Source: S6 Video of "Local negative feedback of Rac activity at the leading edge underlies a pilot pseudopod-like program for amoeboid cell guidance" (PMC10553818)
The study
The authors use light to switch on PI3K signalling, which makes the lipid PIP3, at chosen places in migrating neutrophil-like HL-60 cells, and test how the cells use such signals to choose direction. A computer tracks each cell and moves the light with it.

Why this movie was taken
It shows one migrating cell (no latrunculin) expressing opto-PI3K. The cell is first tracked, then stimulated continuously with blue light at one edge (left in the figure's scheme), then exposed to light over the whole cell. The grey signal, apparently inverted so that dark is bright, is Pak-PBD-mCherry, a biosensor mainly for active Rac, imaged by TIRF at the cell's lower surface. Single panel. Solid outline: presumably the segmented cell; dashed circle: probably the light region. The meaning of the outline colours and grey cross lines is not stated. Printed clock -210 to 257 s, about 5 s per frame; zero is probably the switch to global light, but this is not stated. Scale bar 50 µm.

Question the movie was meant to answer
How, if at all, do the cell's direction of movement and its Rac biosensor distribution change as the light pattern changes?

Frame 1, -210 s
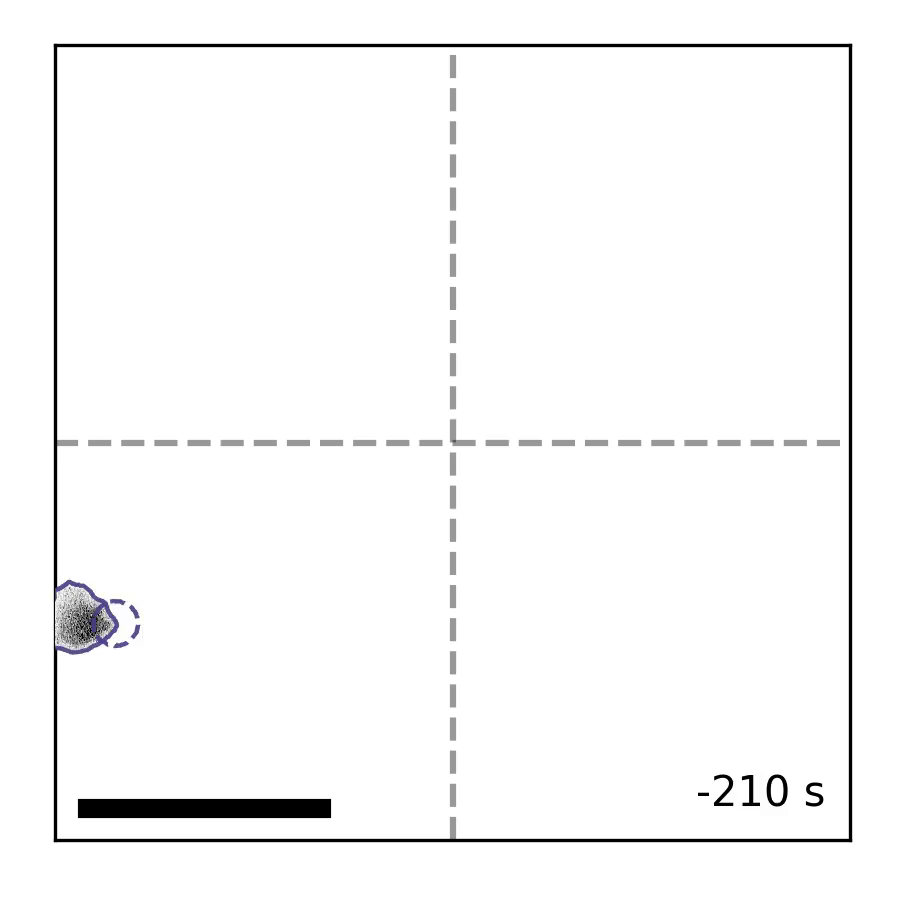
This neutrophil-like cell steers by placing active Rac at one side. In such cells, PI3K makes PIP3 at the membrane, which helps activate Rac; Rac-GTP drives branched actin assembly through WAVE and Arp2/3, pushing the front forward. Positive feedback sustains the front, while inhibition and membrane tension limit rivals and RhoA–myosin contracts the rear. Here light replaces the chemoattractant by recruiting PI3K activity to chosen membrane. The experiment asks whether the cell simply follows the side with most PIP3, or whether it also adapts, so that removing the spatial difference with global light changes its direction.

At -210 s the cell lies partly outside the field, with about 14 µm of its height visible. Pak-PBD is already enriched on the lower membrane, most densely from the middle of the visible part toward the tapered edge that the probable light region overlaps, and weaker toward the upper margin. That fits Rac activity biased toward this edge, but closer contact with the glass would also strengthen a TIRF signal, and the hidden part could hold more. One frame cannot show whether the light is already on, whether it caused this bias, or which way the cell is moving.

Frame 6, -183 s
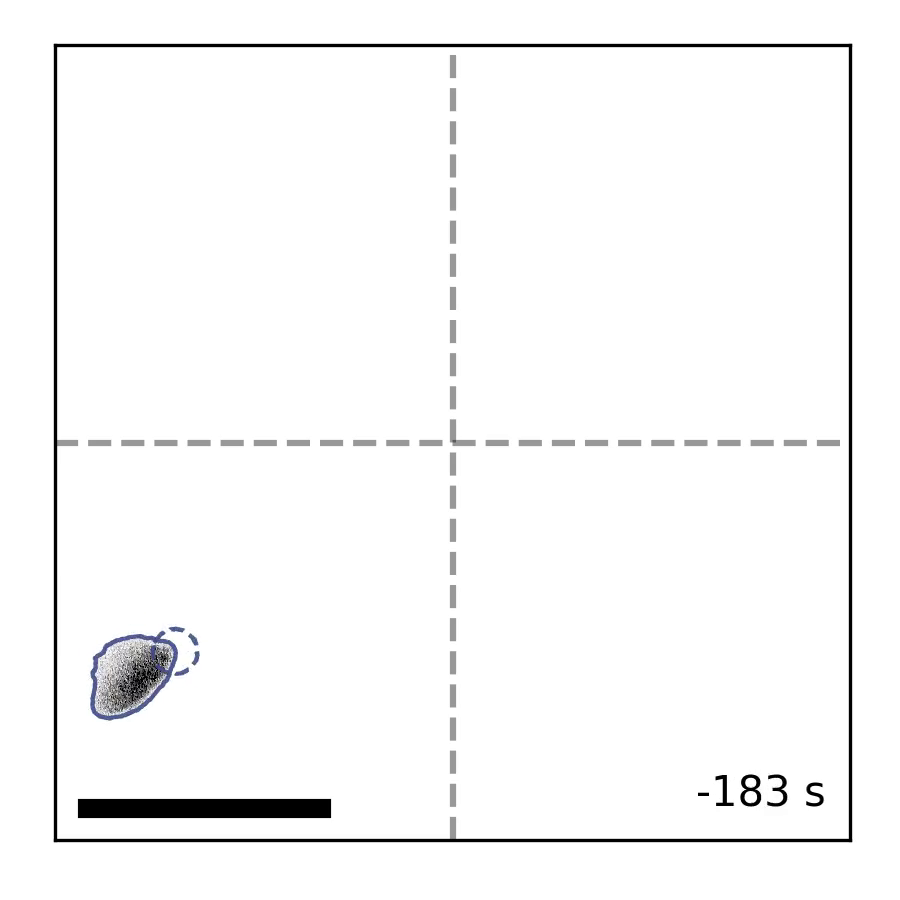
The cell is migrating persistently, and its Rac activity is polarised along the direction of travel. Now that the whole cell is in view, Pak-PBD is densest along the advancing side and weak across the trailing side, so the hidden part did not hold a stronger Rac domain. The leading edge advances about 15 µm in 27 s, roughly 33 µm/min, at a fairly steady pace and on a nearly straight path, which fits sustained Rac-driven actin assembly at the front.

The trailing margin keeps up: it indents at -194 s and is smooth again by -189 s, probably as myosin contraction and release of adhesion pull it in unevenly. The Rac-rich zone meanwhile spreads from the tapered tip into a broad front, extending well beyond the probable light region, which now sits at one end of it, about 45 to 70° to one side of the heading. Self-reinforcing Rac activity could spread the front this way, but without an unlit comparison, the movie cannot yet show whether light is steering the cell or tracking its existing front.

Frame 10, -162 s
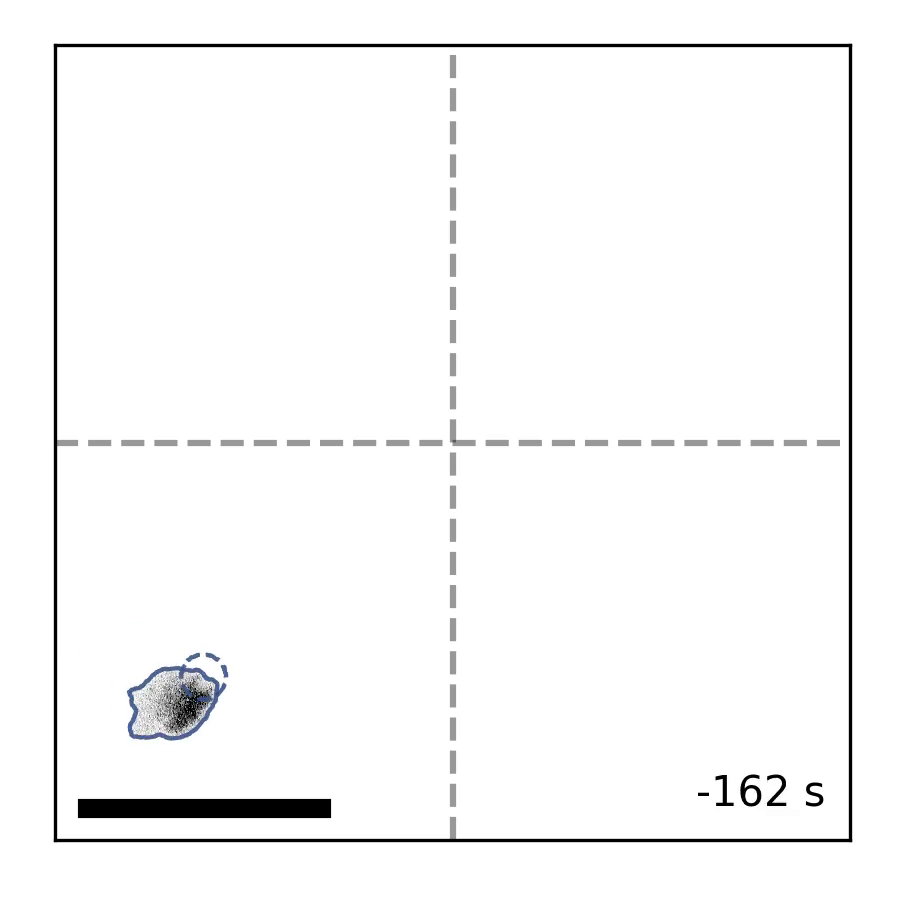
The cell is narrowing its front, turning part of its old front flank into rear and starting to bend its path toward the probable light region's side. Pak-PBD fades at the end farthest from that region and concentrates at the other end, next to and partly within it. The Rac-poor end is left behind as a lobe behind a deep notch at -168 s, then mostly drawn in by -162 s, leaving a ragged two-cornered trailing edge. Loss of Rac-driven protrusion there probably let myosin contraction take over, with lingering adhesions making the retraction uneven.

Migration does not pause: the cell body moves about 10 µm in 21 s, near 29 µm/min. The Rac-rich side swings toward the probable light region's side by -179 to -168 s while the path still holds its old direction; only in the last step, to -162 s, does the path bend that way, by about 30°. Local PIP3 could favour that end while membrane tension or inhibition weakens the other, but spontaneous competition within a broad front would look the same. Peak Pak-PBD still extends outside the circle, so Rac does not simply mirror it.

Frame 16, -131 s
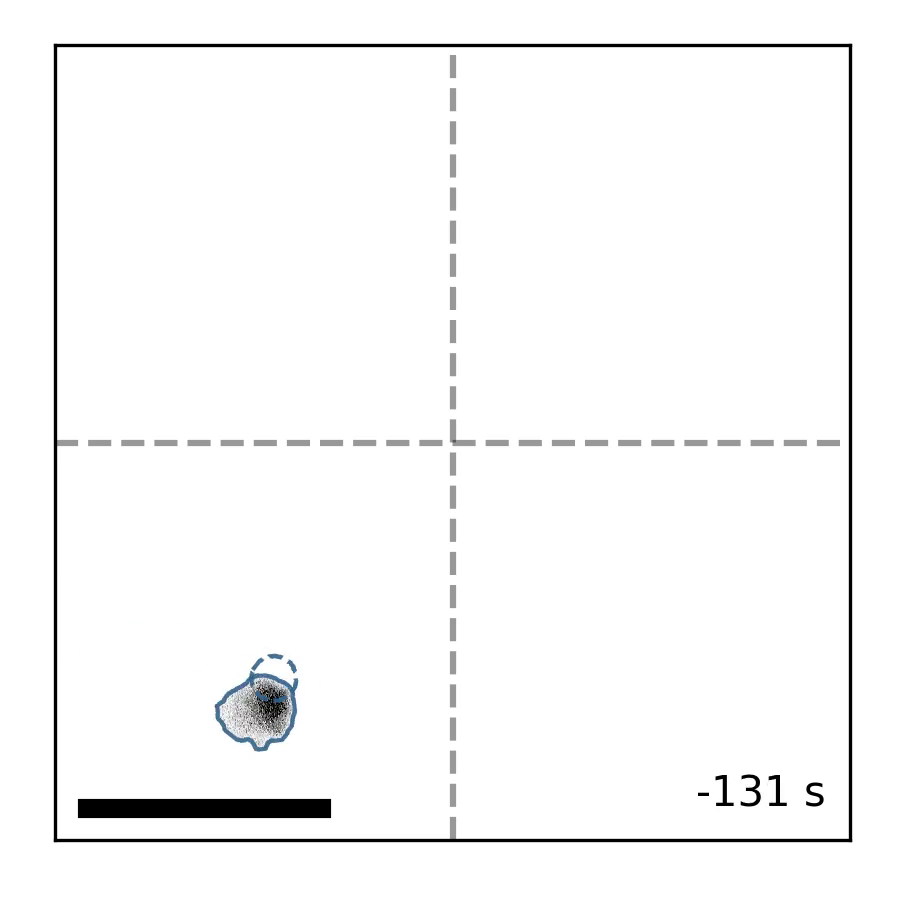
The cell is turning toward the probable light region's side, with its strongest Rac activity shifting the same way. Its heading rotates by about 30 to 40° over this interval, while the circle, which is re-aimed as the cell moves, stays about 50 to 60° to the side of the path. At -147 s Pak-PBD still forms a broad band along the leading side. By -136 s it is concentrated in the corner nearest the circle, and it stays there at -131 s, while the opposite flank is paler and ends in a small nub. The cell probably disfavours that far part of the front as Rac activity consolidates in one domain.

The edge inside the circle dents at -157 s and fills again by -147 s, so protrusion there was not steady. The body still advances about 17 µm in 31 s, near 33 µm/min, so the cell steers by a gradual curve rather than by stopping to build a new front; existing actin and adhesions could explain why it bends rather than swerves. Because the circle moves with the cell, spontaneous wandering of the front remains possible.

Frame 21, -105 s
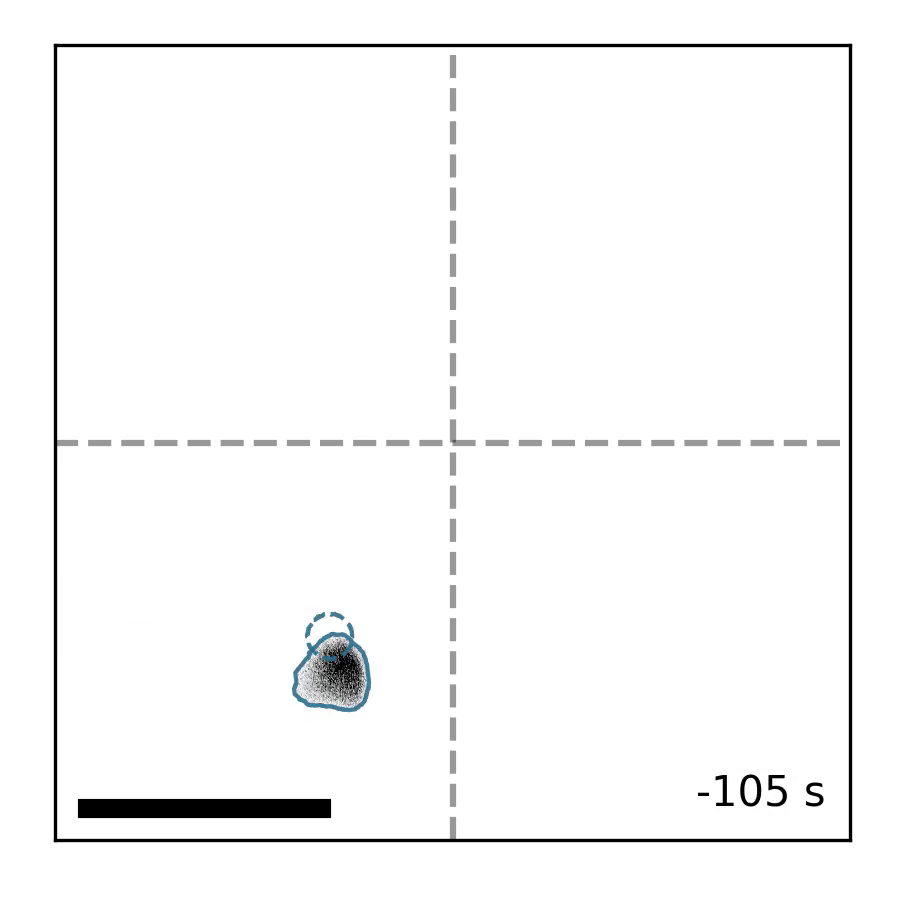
The cell keeps curving toward the flank at the probable light region. The body advances about 16 to 17 µm in 26 s, near 38 µm/min. Its travel swings most toward the circle between about -126 and -110 s, then bends back partly in the last step. The circle is re-aimed as the cell turns and stays roughly 50 to 60° to the side of the path, so the cell never comes to point straight at it.

Rac activity does not stay fixed at the circle. Pak-PBD dims overall at -126 s, with its strongest patch at the circle, and recovers beside the circle by -115 s. By -110 s it is strongest along the adjacent leading flank, while the cell pushes a small, pale lobe into the circle; by -105 s this lobe is part of a rounded edge and the Rac-rich zone is broad. Signal inside the circle falls from about 1.4 times the cell average at -126 s to average or below from -110 s. Probably two neighbouring parts of the front compete, one favoured by local PIP3 and the other by existing polarity; local inhibition of Rac could also contribute. The trailing nub is absorbed, presumably by rear contraction. Spontaneous wandering is still possible.

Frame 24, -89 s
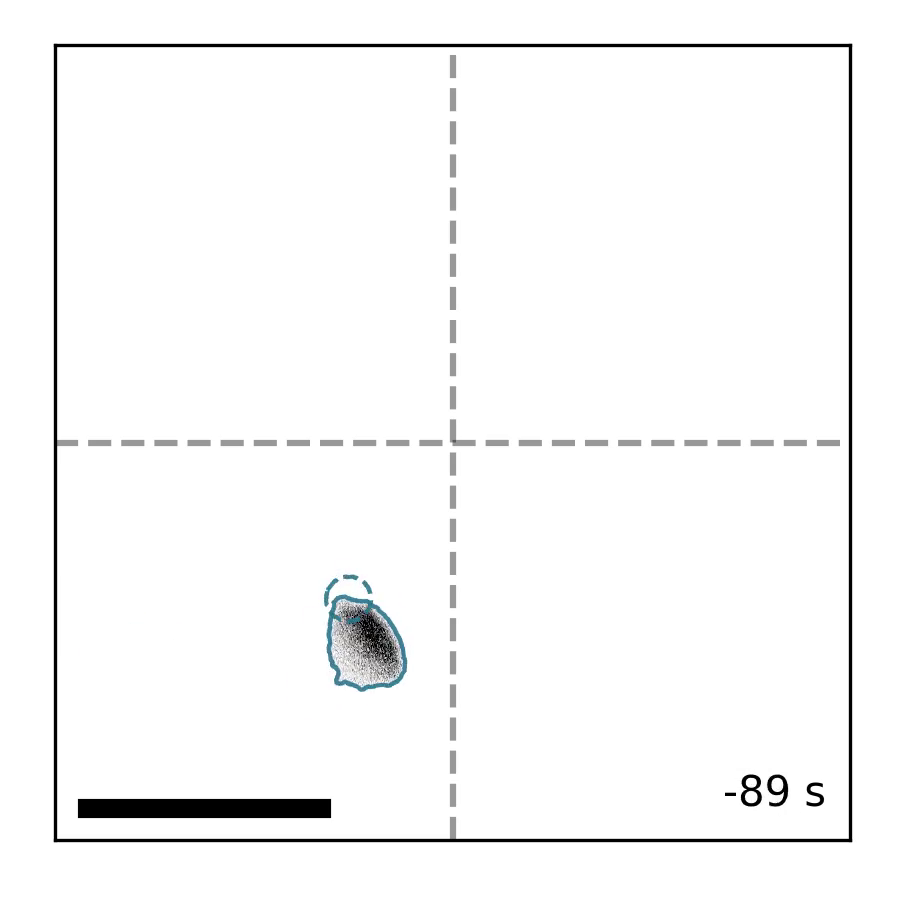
The cell is continuing its turn, now building a front that spans both the probable light region and the flank it was already advancing on. The body moves about 8 to 9 µm in 16 s, near 32 µm/min, and its heading rotates by roughly a further 20° toward the circle's side, while the re-aimed circle stays about 55 to 65° off the path.

Pak-PBD is strong at the pointed tip beside the circle at -100 s, then forms a dense band from the circle's edge along the leading flank. The membrane inside the circle pushes out as a rounded lobe by -94 s and a blunt corner by -89 s, though the outermost corner is paler than the band. Local PIP3 probably supports this protrusion while older Rac polarity sustains the flank; thin or loosely attached membrane could also look pale in TIRF.

The flank behind the lobe indents at -94 s and straightens by -89 s as the Rac-poor rear advances faster, leaving a small tail. Rear contraction probably helps swing the cell's axis, but spontaneous turning is not excluded.

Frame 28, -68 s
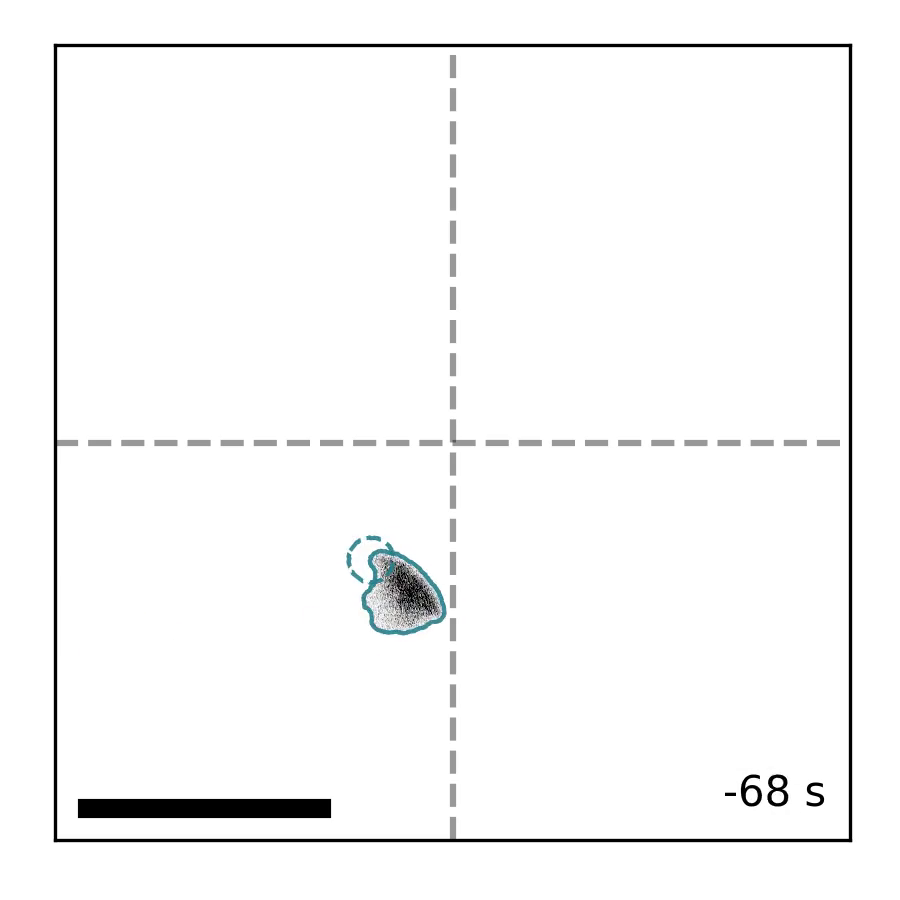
The cell's turn toward the probable light region's side stalls and partly reverses. The body advances about 12 µm in 21 s, near 35 µm/min. It keeps turning toward the circle until about -79 s, then its path swings back by roughly 20°, so the older leading flank dominates again.

Pak-PBD stays concentrated along the leading flank, dims somewhat at -79 s, then by -73 s extends to the corner farthest from the circle, where a short tip pushes out. By -68 s the Rac-rich band runs from the circle's edge to that corner, while membrane inside the circle carries only moderate signal, about three-quarters of the cell average. There, the cell has a small hooked lobe with a notch on its rear side, probably where protrusion meets retracting membrane. The trailing tail has been absorbed.

If the circle marks active light, local PIP3 is not sufficient at this moment to keep pulling the front round; self-sustaining Rac polarity may outcompete it, or local inhibition may blunt its effect. Rac levels alone cannot separate these.

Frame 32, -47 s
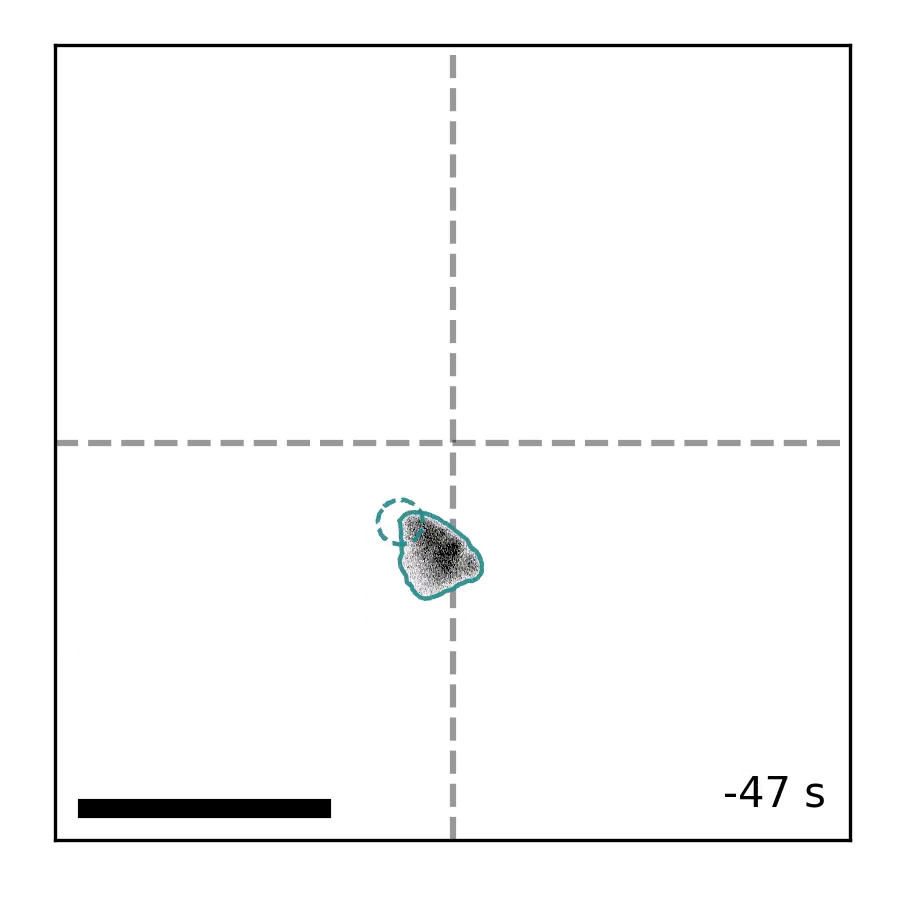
The cell resumes its turn toward the probable light region's side. The body advances about 10 µm in 21 s, near 30 µm/min. Its path is still tilted away from the circle until -58 s, then swings about 45° toward it by -47 s.

The hooked lobe and notch inside the circle smooth into a nearly straight flank by -58 s, as the neighbouring rear moves up. Pak-PBD stays strongest in the middle and far part of the leading side through -52 s, so the path bends before the main Rac-rich zone has moved over. By -47 s the band looks less compact, the far corner has pushed out a blunt tip with only moderate signal, and the corner at the circle is darker than at -63 s, though still below the cell average. The rear narrows to a tapered point, probably by myosin contraction, and this rear retraction may help swing the cell's axis.

Local PIP3 may be slowly raising Rac activity at the circle without displacing the older front, though fluctuation or closer contact with the glass could explain so small a rise.

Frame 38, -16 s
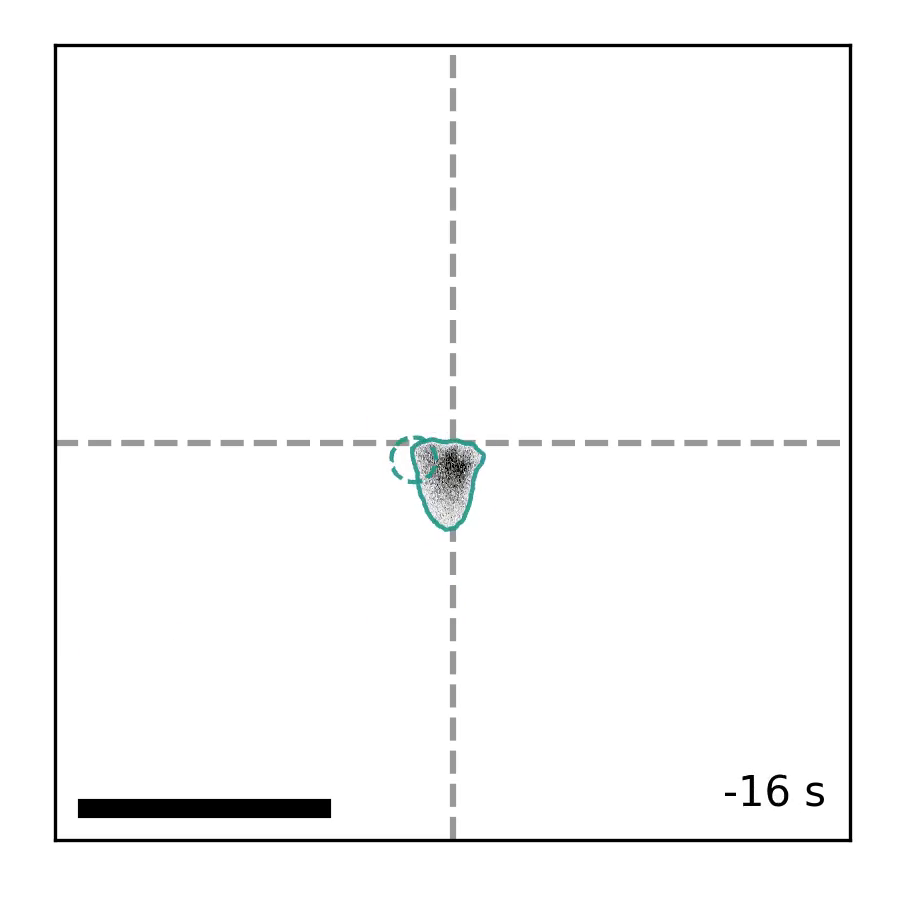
The cell swings its front partway toward the probable light region, then settles into a straight, streamlined run with that region still at one front corner. The body advances about 15 µm in 31 s, slowly at first, then near 33 µm/min. The leading side, which faced obliquely away from the circle, now lies almost square to the path.

This follows a shift in Rac activity: Pak-PBD concentrates toward the circle's end at -37 s, then by -31 s forms a compact patch behind the middle of the front. The far tip is drawn in, pushes out briefly at -26 s and is absorbed again by -21 s. By -16 s a pale corner returns there, while the rear, ragged at -31 s, has tapered, probably through myosin contraction and adhesion release.

The densest Pak-PBD ends just outside the circle, on the side away from it, so the possible Rac rise at the circle did not become a takeover. Local PIP3 may bias which end survives without capturing the front; spontaneous turning remains possible.

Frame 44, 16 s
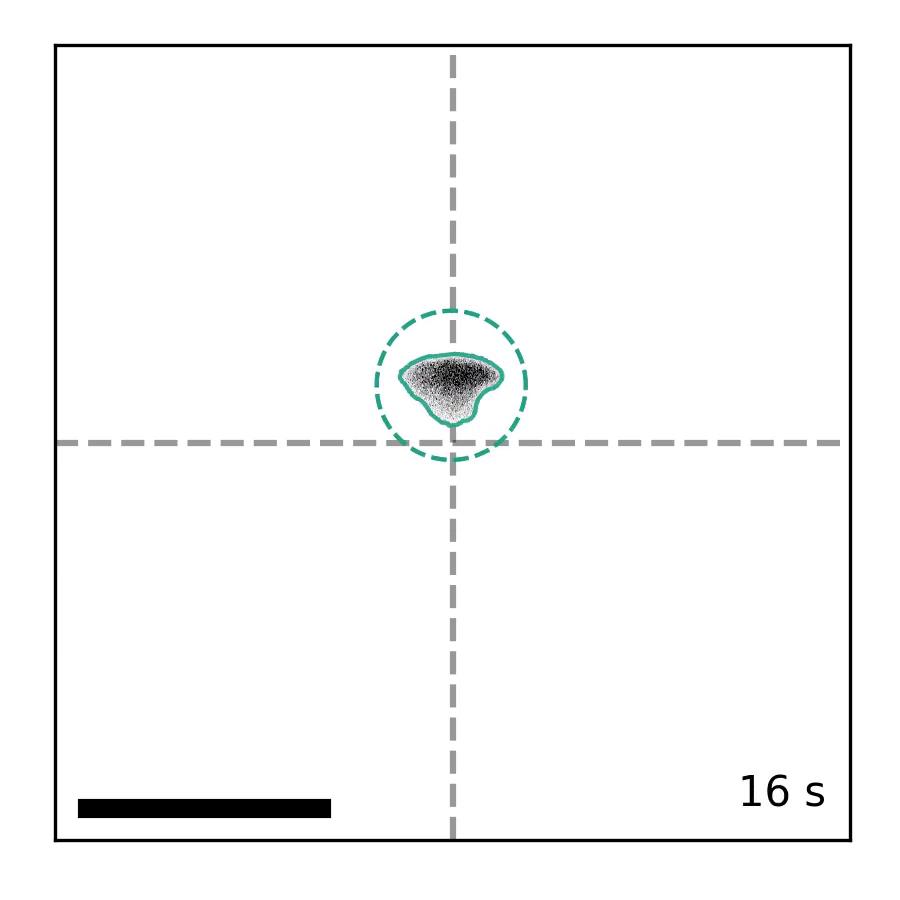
The cell keeps its direction and builds a broader, more Rac-active front after the light region expands. The dashed circle grows at 0 s to surround the whole cell, which supports zero as the switch to global light. The leading edge advances steadily, about 17 µm in 32 s (near 32 µm/min), so the switch causes no visible pause or turn yet.

A pale lobe at the formerly lit corner pushes out at -5 s, is a pointed flank projection at 0 s and is absorbed by 5 s. Losing its local PIP3 advantage may have ended it, but similar lobes retracted earlier. From 5 to 16 s the front widens from about 13 to 20 µm. Average Pak-PBD rises by about a quarter between -5 and 10 s; the tapering rear darkens in similar proportion but stays much paler than the front.

Global PIP3 probably raises Rac activity across the cell without erasing its polarity. Closer contact with the glass could add signal, and rises at least as large occurred before the switch, so the light need not be the cause. At 16 s the formerly lit end of the front is about a third dimmer than the opposite end, but a lean away from that side was already visible at -16 s, so it does not establish adaptation.

